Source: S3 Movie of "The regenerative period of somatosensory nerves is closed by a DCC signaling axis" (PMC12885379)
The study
The authors use a pulsed laser to cut the centrally-projecting axons of single dorsal root ganglia (DRG) in living, anaesthetised zebrafish larvae of different ages, then film what the axons do. They test the roles of surrounding glia and of the DCC, cAMP and Rac1 signalling pathway.

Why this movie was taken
It is the vehicle control (1% DMSO) for drug and mutant experiments on growth cone actin. The larva is 3 days post fertilization, Tg(sox10:Gal4+myl7:GFP);(UAS:LifeAct-GFP). LifeAct-GFP (shown in grey; brighter means more filamentous actin) labels DRG cells, including the growth cone; other cells are also bright in this field. Single panel, maximum projection of a 40 µm stack with 1 µm steps, one frame every 5 min. Filming starts about 0.1 h after the cut; the printed clock runs from 00:00:00 to 23:00:00, although the caption says 22 hours. A red open circle, added by the authors, marks the growth cone they tracked once axon extension begins. Scale bar 10 µm.

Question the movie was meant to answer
After the cut, what does the growth cone do over time, and how does its actin signal vary in brightness, duration and position?

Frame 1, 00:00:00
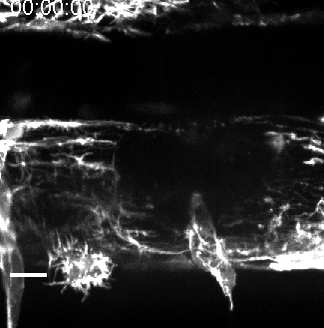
A dorsal root ganglion holds sensory neurons and glia beside the spinal cord. Each neuron normally sends one process to the periphery and a central axon through the dorsal root entry zone into the cord, where it branches and runs lengthwise. Cutting the central axon tests whether the neuron can rebuild a growth cone, extend and re-enter. In growth cones elsewhere, Rac1 promotes branched actin assembly and protrusion. In developing zebrafish DRG axons, however, forced Rac1 activity largely abolishes the actin concentrates used to enter the cord [PMC6362287], so its role here is not simply to drive growth. LifeAct reports where filaments accumulate, not Rac1 activity itself. With vehicle only, this larva sets the baseline.

About six minutes after injury, regrowth is not yet evident. The spindle-shaped cell group in the close-up is probably the injured ganglion. Actin outlines its cell borders, so its body appears intact, and its blunt, dim end toward the cord carries no obvious growth cone. Above it, the outermost lengthwise tract is beaded and interrupted; this may mark the lesion, but without a pre-cut frame, bleaching or sparse labelling could also explain it. The sox10 driver marks other crest-derived and oligodendrocyte-lineage cells too, so the bright lengthwise processes and the nearby spiky cell, rich in filopodia-like protrusions, need not be DRG axons. The authors' tracking circle is absent, consistent with extension not having begun.

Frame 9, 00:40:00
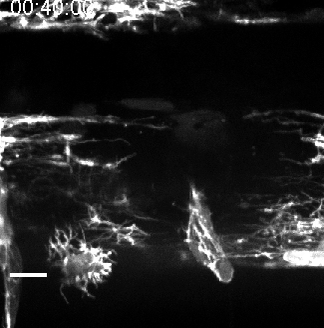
The injured ganglion is rebuilding actin at its cordward end, probably the first step toward a new growth cone. Its blunt, dim end bears a thin spike by 15 minutes and a brighter point by 20 to 25 minutes, which persists while advancing only a few micrometres. Laser bleaching could explain the initial dimness, with fresh LifeAct refilling the end, but the change in shape argues for real filament assembly. There is no tracking circle yet, so this looks like preparation rather than axon extension, and the tip could belong to a neuron or to ensheathing glia.

Directly cordward, the outermost lengthwise tract dies back from the gap. Its two beaded ends withdraw, widening the break from about 15 µm to about 25 µm by 00:40. This supports a cut through or beside the tract, with severed processes retracting or degenerating; they may be sensory branches or glia.

The slender process at the ganglion's opposite end is lost by 20 to 25 minutes, leaving a rounded end, perhaps through tension release or withdrawal. Nearby, the thin process reaching the ganglion from the side has withdrawn by about 25 minutes, leaving a branched, actin-rich arbor. Fine processes also extend from the flanking tracts into the dark gap, perhaps glial probing or regrowing axons.

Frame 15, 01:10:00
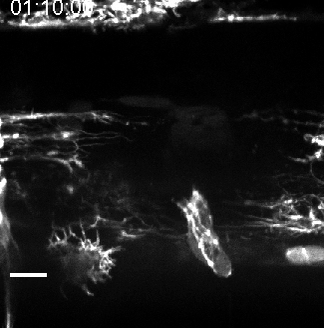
The injured ganglion is still remodelling its actin locally, without committing to axon extension. The thin cordward spike I read as a possible growth cone precursor does not lengthen: by 45 to 55 minutes it gives way to a broader end with a faint, lamella-like veil, which narrows again by 01:10. This suggests filaments assembling and turning over in exploratory protrusions; which signals drive them cannot be read from LifeAct.

A second active site appears abruptly on the ganglion's flank, just below the tip. A rounded, actin-rich bulge at 01:05 becomes a spiky protrusion angled toward the cord by 01:10. It could be a neurite starting, or a glial process or bleb; only persistence will tell.

On the opposite flank, the thin process linking the ganglion to the bright elongated cell breaks up and disappears by about 55 minutes. The broken outermost tract keeps dying back, its near fragments reduced to scattered beads and the gap widened to roughly 40 µm by 01:00, as severed processes would. Several fine processes probing the gap from the tract also withdraw, so their earlier advance was not sustained regrowth.

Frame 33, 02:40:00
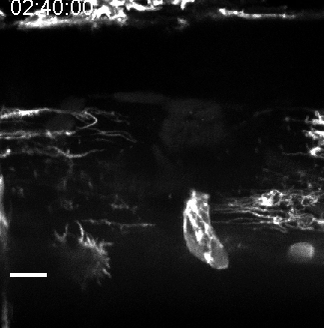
The injured ganglion still has no axon growing out, but keeps assembling and dismantling short actin protrusions. The spiky flank protrusion fails the persistence test: it is gone by 01:25, so it was not a committed neurite. The cordward end switches between a narrow, bright tip (01:25, 01:55 to 02:25) and a blunt, veil-like edge (01:40, 02:35) with no net advance; at 02:40 a small point is re-forming beside the veil. A lower flank bulge lasts from about 01:25 to 01:55, and a spike on the opposite side appears at 02:25 and is gone by 02:40. Probably actin can polymerise at many sites, but no site yet has the polarity or microtubule support to sustain extension.

Nearby processes are more persistent. Fine strands from one lengthwise bundle approach the ganglion by about 01:55 and lie beside its flank at 02:40, perhaps as glial probing or regrowing axons; contact is uncertain in a projection. Across the gap, a tract process bends into a hairpin instead of crossing. The spiky cell loses protrusions and dims, through withdrawal, bleaching or drift in depth.

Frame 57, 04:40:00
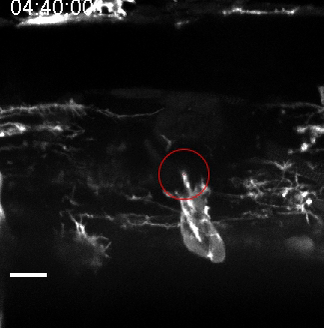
The injured ganglion now appears to favour one outgrowth site. A spike at its cordward end, re-forming since about 02:40, outlasts the earlier short-lived protrusions, and the authors' tracking circle appears at 03:05. Extension remains slow and reversible. Relative to the ganglion body, the tip hardly moves until about 04:00, gains roughly 3 µm by 04:25, shortens abruptly by 04:35 and partly re-extends by 04:40, for a net gain of about 2 µm. Meanwhile the spike thickens and its actin brightens, probably as filaments bundle faster than the process lengthens. A veil and shorter side spikes at its base show that actin dominance is not exclusive. Whether microtubules have entered to stabilise it cannot be seen.

The strands I called more persistent do not hold their position: the parallel bundle beside the ganglion reorganises into a branched, shifting arbor, favouring oligodendrocyte-lineage glia over regrowing axons. Still, thin processes now approach both flanks of the ganglion. In the gap, the hairpin disappears, a tract process extends inward, and a separate thin lengthwise process shrinks to a short segment by 04:25, then begins to brighten. Contact remains unproven in projection.

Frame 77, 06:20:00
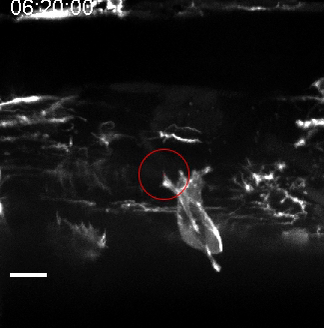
The injured ganglion shifts its activity from one protrusion to another. The cordward spike dims and shortens into a broad veil by 04:55, with actin concentrated at its base, and that site fans out again by 05:15. The tracking circle, however, jumps about 6 µm at 05:10 to a side protrusion that was already present before the spike failed. So the apparent sideways turn is a change of structure, perhaps of cell, and not one growth cone reorienting. This side process shortens to a blunt nub by 05:45, then sends a thin spike about 3 to 4 µm cordward by 06:15 and loses part of it by 06:20. Net advance is essentially nil. Two more prongs flank it, one knob-tipped, so no site dominates. Probably filaments disassemble at one place and nucleate at another.

The peripheral end also becomes active: a process emerges around 05:40 to 05:45 and reaches about 6 µm, with an actin-rich tip. It may be a peripheral neurite or a glial process.

In the gap, the long tract process withdraws by about 06:05. Meanwhile the short segment grows into a bright, star-shaped structure by 05:10, then sends out lengthwise arms, well before any axon reaches it. With the reshaping arbor beside the ganglion, this favours glia.

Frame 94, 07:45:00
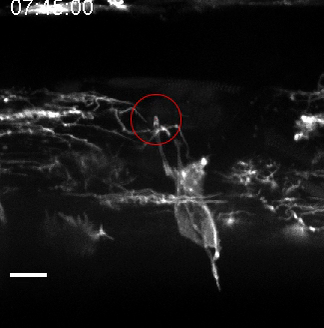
The injured ganglion now converts one of its prongs into real outgrowth, the first sustained axon-like extension in this movie. The tracked prong slips back slightly until 06:30, lunges and partly retracts around 06:40, then advances until its tip lies about 16 µm farther from the ganglion body by 07:30, fastest from about 06:55 to 07:25 (roughly 0.4 µm/min). It slips back about 2 µm by 07:45. It leaves a thin, dim shaft behind a small actin-rich tip. Probably microtubules now support the shaft while actin turnover stays at the tip; neither microtubules nor Rac1 is visible here.

The tip reaches the star-shaped structure in the gap by 07:10 to 07:15 and pauses just beyond it, perhaps at the dorsal root entry zone or on a glial substrate. That structure was already bright before the axon arrived, so its actin should not be read as the growth cone's. Tract branches extend toward the same spot. Overlap does not prove contact or re-entry.

Two more thin strands link this level to the ganglion by 07:45. One appears abruptly above a second prong at 07:35; the outer one grows down from an arm of the star toward the ganglion, so it is probably not a ganglion axon. The knob-tipped prong stays short. The peripheral process retracts and regrows, for a net gain of about 5 µm.

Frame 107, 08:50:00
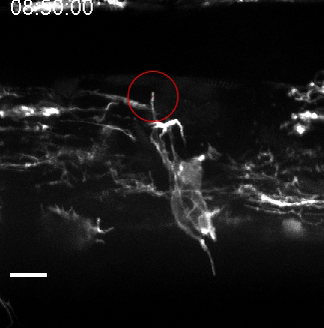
The regrowing axon passes its pause point in one lunge and then holds. Its tip gains nearly 5 µm between 07:45 and 07:50, about 1 µm/min, then stays within about 1 µm of that position relative to the ganglion through 08:50. A thin spike advancing this fast suggests actin-based, filopodium-like protrusion that has yet to be consolidated. Short side arms cluster near the tip from 08:10 to 08:35, but the brightest is continuous with a process from the tract, which remains as the axon returns to a single thin spike by 08:40. So not all of the splay is axon branching. The shaft crosses this process but does not turn lengthwise, so spinal entry remains unproven.

The brightest actin lies behind the tip, where the star-shaped structure becomes an arch, intense by 08:20 and lasting through 08:50. Developing DRG axons concentrate actin within the growth cone at cord entry [PMC6362287]. This structure instead predates the axon's arrival and lies along the shaft, so it is probably a glial process overlapping it. The arch's outer strand fades toward the ganglion by 08:50.

At the peripheral pole, a cell compacts within an actin-rich rim and sprouts a side spike, perhaps through cortical contraction. Beyond the ganglion, a star-shaped arbor disperses as nearby lengthwise processes brighten, again suggesting glial remodelling.

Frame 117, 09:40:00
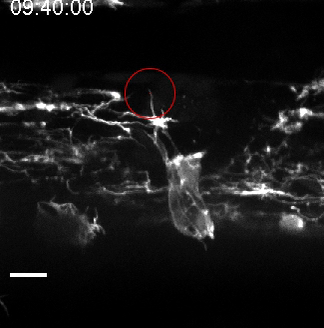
The regrowing axon has stopped advancing. Its tip shifts only about 1 µm, no more than the ganglion's own drift. Its thin spike brightens briefly around 09:05 to 09:10 and is dim by 09:40, so this burst of filaments does not restart growth.

The arch at the pause site shortens its outer arm and condenses into a compact, star-like focus with short side spikes. Actin concentrates last about 40 minutes in developing DRG axons entering the cord and about 26 minutes in regenerating ones [PMC6996490]. This focus has been intense for about 80 minutes, sits behind the tip and began as a structure present before the axon arrived. That argues against an invasive structure of this axon and favours an overlapping glial cell or process, although sister neurites could contribute.

The tract process that crossed the shaft withdraws, leaving a bright blunt end, so that overlap was not a lasting connection. Lower tract branches instead extend to the actin focus by about 09:25; contact is unproven.

The ganglion also shifts activity cordward: its peripheral process shortens by about 7 µm, mostly from 09:05 to 09:25, while actin spreads along a cell's cordward edge. Whether these changes are linked is unknown.

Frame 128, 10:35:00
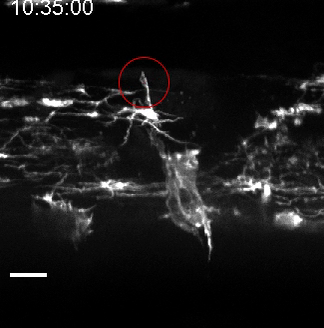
The regrowing axon becomes active again. Its tracked spike stays thin until about 10:10, then brightens and thickens, and the tip ends about 4 µm farther from the ganglion by 10:35 than at 10:00, with a small actin-rich swelling. Probably filaments are bundling and a growth cone is rebuilding at its tip.

The brightest actin still belongs to the star-shaped focus at the pause site, which sends thin arms lengthwise in both directions and, from about 10:10, branches back toward the ganglion. Lengthwise arms could be central branching after entry, but the compact body with many fine arms fits an oligodendrocyte-lineage cell better. Such cells do contact the dorsal root entry zone and settle on sensory axons in developing zebrafish [PMC9207214]. Meanwhile the outer strand to the ganglion disappears and the remaining link becomes a faint veil, so the axon's continuity is uncertain.

The ganglion's cordward shift was temporary: its peripheral process shoots out about 5 µm between 10:00 and 10:10, withdraws by 10:25, then partly regrows. Beside its flank, a kinked process gives way to straight lengthwise strands, still without proven contact.

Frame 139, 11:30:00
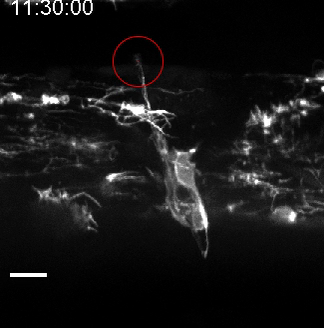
The regrowing axon extends cordward in bursts separated by a retreat. Its tracked tip jumps about 2 to 3 µm by 10:40, then slowly gives back most of this by 11:10 while actin thickens in the shaft. It advances again by about 3 to 4 µm, mostly between 11:15 and 11:20, when a rounded, moderately bright knob leads, and reaches its farthest point by 11:20 to 11:30 as the tip dims and frays. Probably filaments condense as the shaft contracts, then disassemble or redistribute after protrusion, so bright actin here does not simply mean growth. The tip now lies beyond the outermost labelled tract without turning lengthwise, so it may be overshooting its normal route.

A stalk from the ganglion becomes clearer and meets the shaft beside the star-shaped focus. This restores likely continuity. The focus shifts sideways while its arms remodel, further favouring a separate glial cell.

A lengthwise process reaches the ganglion's flank by 11:00 to 11:10, then withdraws; the opposite strands also retreat. The peripheral process retracts early and regrows as a narrow loop.

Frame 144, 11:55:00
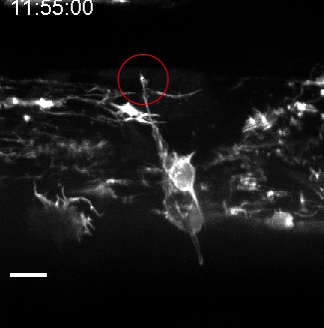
The regrowing axon gives back most of its last advance, so the apparent overshoot did not become stable extension. Its tip holds roughly steady until 11:45, still dim, then withdraws about 2 to 3 µm by 11:55 after allowing for drift, ending near the level of the outermost tract. As it retreats, actin condenses into a small bright bead at the tip, again pairing bright actin with retraction. Probably contraction and retrograde flow outpace assembly; poor adhesion beyond the tract could contribute.

In the ganglion, a cell changes from elongated to rounded between 11:35 and 11:55. Its cortical actin shifts from the peripheral-side edge to an actin-rich rim cordward, suggesting cortical contraction, while the peripheral loop narrows to a single thin process.

The star-shaped focus loses several arms, including those toward the ganglion, yet the axon's stalk remains, supporting separate cells. Lengthwise processes probe both ganglion flanks from about 11:40; the strand on the far side pulls back by 11:55.

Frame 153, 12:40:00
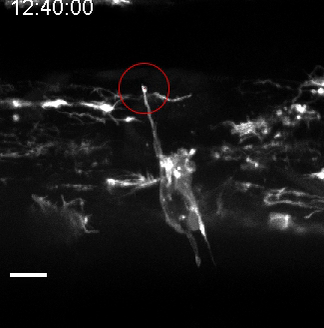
A cell inside the ganglion divides. It is fully round, with an even actin-rich cortex, at 12:00, and is pinched into two lobes by 12:10, as expected when an actomyosin ring contracts in cytokinesis. By 12:20 the lobes have lost their round outlines and actin concentrates between them, as the daughters probably spread and rebuild adhesions. The rounding I ascribed to cortical contraction was therefore mitotic rounding. In larval zebrafish ganglia the dividing cells are almost all non-neuronal [PMC3438120], so this is probably a satellite glial cell or progenitor; whether injury triggered the division is unknown. At 12:25 only, a rounded body about 4 µm long with an actin-rich rim bulges from the ganglion's flank, probably a bleb. A thin second peripheral process appears by 12:40, perhaps from a daughter.

The axon shaft persists alongside, so it belongs to another cell. Its tip holds or advances slightly to 12:10, appears forked at 12:20 to 12:25, though one arm may belong to the crossing tract process, then shortens by about 3 µm by 12:40 into a compact, bright bead. Bright actin again accompanies retraction.

The star-shaped cell withdraws along its tract, leaving the axon bare and confirming it is separate. A lengthwise bundle now stays against the ganglion's flank from about 12:20.

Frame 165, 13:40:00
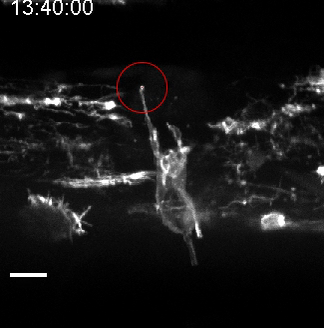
The regrowing axon stalls rather than withdrawing: its tip gains about 1 µm by 13:00, then slips back to its starting position. The actin bead dims during this small advance and returns by 13:40, again linking compact actin with a non-growing tip. A glial remnant beside it breaks into puncta and vanishes by 13:20, without the axon responding.

Actin activity shifts to the ganglion's cordward end. From 13:00 a patch thickens the proximal shaft and stays there, opening into a loop at 13:30, so it is more likely a second process running alongside than a travelling actin wave. At the opposite corner, a spike appears by 13:10 and becomes a hooked process of about 7 µm by 13:40, perhaps a competing neurite or a daughter cell's protrusion. The newer peripheral process shortens by about 7 µm, with a brief re-extension near 13:10.

The flank bundle did not stay attached, as I suggested: it pulls slightly away as a hairpin at 13:00, then returns and consolidates lengthwise, fitting glial remodelling.

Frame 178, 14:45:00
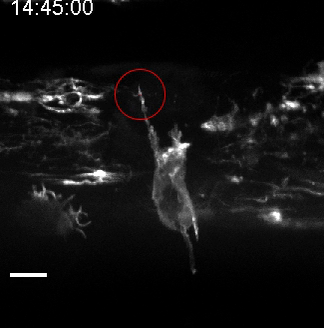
The regrowing axon is still stalled, but its tip returns to exploratory protrusion. The compact bead shrinks by 13:50 and gives way to short forks at 14:00, then a single spike by 14:25, with a new side branch at 14:45. Allowing for drift, the axon gains nothing, so losing the bead does not by itself restart growth. Probably filopodia form and are pruned without adhesion or microtubules consolidating one.

The proximal actin patch condenses into a bright spot until about 14:10, then spreads and dims without moving tipward, again arguing against a travelling wave. The competing hooked process becomes a short, frayed tuft while actin builds along the ganglion's cordward edge. The newer peripheral process retracts about 3 µm by 14:00 to 14:10, then regrows beyond its starting length.

The flank bundle withdraws several micrometres, so its attachment was temporary. Tract processes near the axon tip also pull back and reorganise into loops, ending as an actin-rich ring; glial membrane folding, wrapping or engulfment are all possible.

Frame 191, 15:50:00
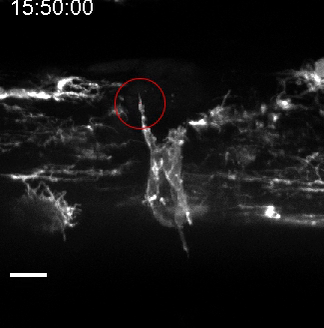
The regrowing axon loses ground, and its exploratory protrusions still fail to become stable extension. Its side branch is pruned by 14:55 and a bead forms just behind the tip at 15:05, but that bead disperses before the tip retreats about 2 µm, mostly between 15:20 and 15:40. The retreating tip is thin and dim, so bright actin does not always accompany retraction; net disassembly is a likely alternative to contraction. Actin later thickens the shaft behind it.

The ganglion shifts actin away from its cordward edge. That edge fans into short spikes at 15:05, then dims, while bright patches build along the axon-side flank from 15:30, probably marking cell-border remodelling. The longer peripheral process shortens by about 4 µm.

The tract ring multiplies into several loops by 14:55, then collapses into elongated strands, favouring transient membrane folding over stable wrapping. Tract processes approach the axon tip as it retreats, but no contact is resolved, so repulsion remains a guess.

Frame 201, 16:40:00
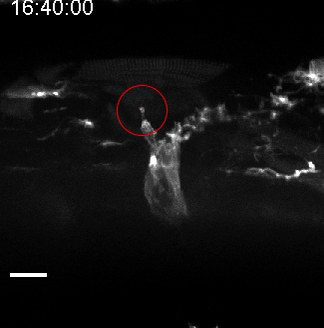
The regrowing axon resorbs its leading spike and retreats, its largest loss since 12:40. The spike thins and dims by 16:05, leaving a fine thread above a blunt bulb, and the tip falls back by about 4 µm by 16:30. The authors' circle shifts less because it sits behind the spike. Actin condenses into a small tip bead only at 16:25 to 16:30, once most of the length is gone, so here the bead follows retraction rather than driving it. Probably filaments disassemble and cytoplasm drains toward the bulb, although a shortening sister process or sheath could look the same.

The neighbouring tract becomes more exploratory, sending a branched, actin-rich process to within a few micrometres of the axon tip by 16:30, without rescuing growth. A finer process reaches the ganglion's flank by 16:15, then withdraws, while a knobby process approaches its opposite cordward corner; contact remains unproven. The peripheral process shortens by about 3 to 4 µm.

At 16:40 muscle striations appear as tracts, spiky cell and peripheral process fade together, so a depth shift, not cell loss, is likely. The axon had already retreated before this shift, but the bright flank patch at 16:40 is uncertain.

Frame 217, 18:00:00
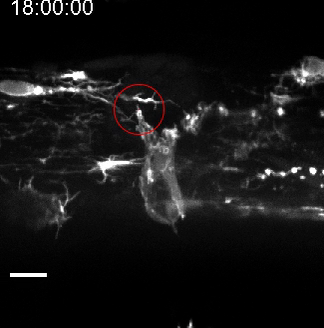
The regrowing axon stops retreating but does not regrow, while actin builds again in its distal shaft. Tracts, spiky cell and peripheral process return together by 17:05, confirming that their loss was a depth shift. The axon is no longer than it was before the shift, so its earlier retreat was real. Its thin leading spike persists while actin brightens behind it from 17:35, produces a short side spike at 17:45 and condenses near the tip by 18:00. Tip position barely changes after allowing for drift, so this is probably local turnover without stabilisation.

Meanwhile, a tract process spans the gap past the axon tip, reaching the opposite arbor by about 17:35. By 18:00 its middle has become a bright, branched segment beside the tip and its far end has thinned; another branch approaches from the tract. These may be glial processes or growing axons, with no proven contact or rescue.

The flank bundle condenses into an actin-rich, many-fingered structure by 17:35, then prunes toward one thick process at the ganglion. On the opposite side, the knobby arbor separates from the ganglion's corner, while a lengthwise process breaks into beads, possibly through pruning or degeneration.

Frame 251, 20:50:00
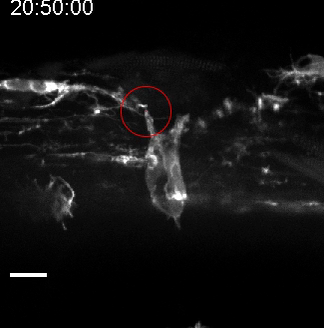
The axon still fails to regrow, but its tip changes shape. The distal shaft broadens into a blunt, forked end by 18:55 to 19:25, then narrows to a thin, actin-rich spike by 19:55. Allowing for drift, the tip stays put or loses 1 to 2 µm by 20:50, so protrusion is again pruned without stabilisation.

A tract cell probably divides beside it: its body rounds within an actin-rich cortex at 18:55 and shows two compartments by 19:25. Its processes thin, then regrow to the axon tip by 19:55 and still overlap it at 20:50. An oligodendrocyte-lineage progenitor fits best, making these processes more likely glial than axonal. The earlier spanning segment is gone by 18:30.

The flank bundle shrinks away by 18:55 to 19:25, then returns as loops and reaches the ganglion, ending beside a ring-like actin structure. The ganglion's competing corner becomes a broad cordward process, gaining perhaps 3 to 4 µm, while actin concentrates near its peripheral pole. Most of the beaded process disappears, favouring degeneration and clearance, though depth drift remains possible.

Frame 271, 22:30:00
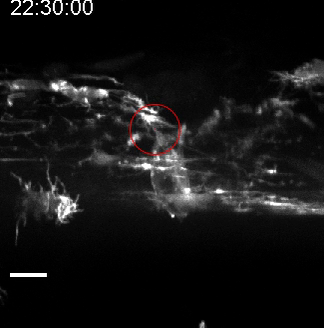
The axon retreats again after holding its length for hours. Its tip holds until 21:05, falls back about 3 µm by 21:25, then slips slowly, ending about 4 to 5 µm nearer the ganglion, beyond shared drift. The shaft shows a bright curl at 21:55 but becomes a short, dim, veil-like stump by 22:30, probably because filaments disassemble as the membrane is pulled back.

Tract processes, probably glial, move the opposite way. They build actin-rich bars over the tip and appear to span toward the ganglion's competing corner by 21:40. Their growth accompanies the retreat, but a barrier or repulsive role is a guess. That corner also shortens slightly.

The flank bundle spreads across the ganglion as a mesh by 21:40, then straightens into lengthwise strands by 22:15, perhaps starting to ensheath it. More strands appear near the peripheral pole, and the spiky cell regrows protrusions. Because many structures brighten as the ganglion blurs, depth drift may contribute.

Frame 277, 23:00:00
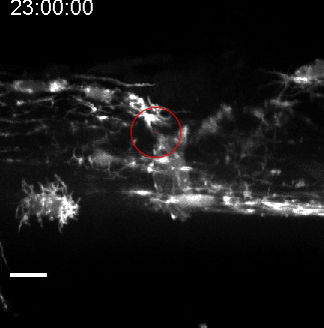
The axon ends the movie without regrowing: its dim, veil-like stump slips back less than 1 µm, slightly more than the ganglion's drift, and builds no lasting growth cone. The clearest actin assembly is opposite it. Tract processes, probably glial, merge from parallel bars into a thick, many-fingered foot aimed at the stump by 22:45, which persists. Contact or inhibition remains unproven. The competing corner brightens until about 22:45, then dims and shortens.

The flank bundle breaks into short segments by 23:00, weakening my suggestion of ensheathment, while a dim cell beside it branches at its far end. Strands and a spindle-shaped body brighten near the peripheral pole, perhaps a Schwann cell entering focus.

Over 23 hours, this control axon initiates repeatedly, extends mainly from about 07:00 to 11:20, then loses length in steps separated by stalls, without visible spinal entry. Its actin appears in recurrent, mobile bursts, but bright actin alone does not predict advance. Earlier work describes the same course: injured DRG axons regrow to the entry zone, form only short-lived actin concentrates and retract, while stabilising drug treatment lets many re-enter [PMC6996490]. Weak stabilisation is therefore a plausible limit here too, though it is not measured.

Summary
After its central axon is cut, a sensory neuron must rebuild a growth cone, extend and re-enter the cord. Over the first hour, the outermost tract above the ganglion dies back, widening its break from about 15 µm to 40 µm. For about six hours the ganglion assembles and dismantles short actin protrusions without committing to one. Tracking begins at 03:05 on a spike that fails by 04:55; at 05:10 it moves to a different side protrusion. From that site sustained outgrowth starts after 06:30, advancing about 16 µm by 07:30. Further bursts (07:50, 10:10 to 10:40, 11:20) carry the tip to its farthest point near 11:20 to 11:30, roughly 25 µm beyond its 06:20 position after allowing for drift. It never visibly turns lengthwise within the cord.

Growth then fails in steps: about 3 µm by 11:55, 3 µm at 12:25 to 12:40, 2 µm by 15:50, 4 µm by 16:30 and 4 to 5 µm after 21:05, with true stalls between. Total loss is roughly 20 µm. Regrowth to the entry zone followed by retraction is also reported for untreated injured DRG axons elsewhere [PMC6996490]. Nearby labelled processes, probably oligodendrocyte-lineage glia, reshape continually. Microtubules, adhesion and signalling are not visible, so the cause of failure is unknown.

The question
The movie answers the question partly. The growth cone explores (00:15 to 06:30), extends (06:30 to 11:20, with pauses and slips), then retracts stepwise to a dim stump by 23:00. Its actin brightness varies in bursts. Early protrusions last minutes to tens of minutes, the clearest tip beads last roughly 15 to 25 minutes (12:30 to 12:50, 13:30 to 13:45), and proximal shaft signal persists for over an hour after 13:00. This resembles the 26-minute concentrates described in regenerating axons, shorter than the 40 minutes seen in developmental entry [PMC6996490]. Position shifts between tip, shaft and ganglion edge. From 08:50 to 16:30, tip brightness and tip displacement are essentially uncorrelated: the tip is beaded while retreating at 11:55, dim while retreating at 15:20 to 16:05, and stationary with a bright bead at 13:35. The brightest focus (08:20 to 11:30) is not the growth cone's: it arose from a star-shaped structure present two hours before the axon arrived and later moved away. Durations are approximate because of overlap, depth drift, saturation and five-minute sampling. One vehicle control cannot test DCC, cAMP or Rac1.

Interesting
1. A cell in the ganglion divides (round at 12:00, two lobes by 12:10). It is probably a satellite glial cell or progenitor, since dividing cells in larval ganglia are almost all non-neuronal [PMC3438120]. I am confident of division, not of exact identity or an injury link. Compare division rates in cut and uncut ganglia, using glial and neuronal nuclear reporters.

2. A star-shaped, probably glial structure forms in the gap by 05:10, and the axon reaches and pauses at it from 07:10. Tract processes later grow over the axon tip as it retreats (21:05 to 22:45), after a probable tract-cell division (18:55 to 19:25). They could guide, block or simply fill space. I am confident of the timing, but not of contact or cause. Label axon and glia separately, then ablate these cells before and after axon arrival and measure advance and retraction.

3. Other sites on the ganglion stay active while the axon fails: the competing corner makes a hooked process by 13:40 and a broad one by 20:50. A second neurite may compete for limited growth material, or this may be glia; I have low confidence in either. Label single neurons with actin and microtubule reporters, then ablate the corner process.

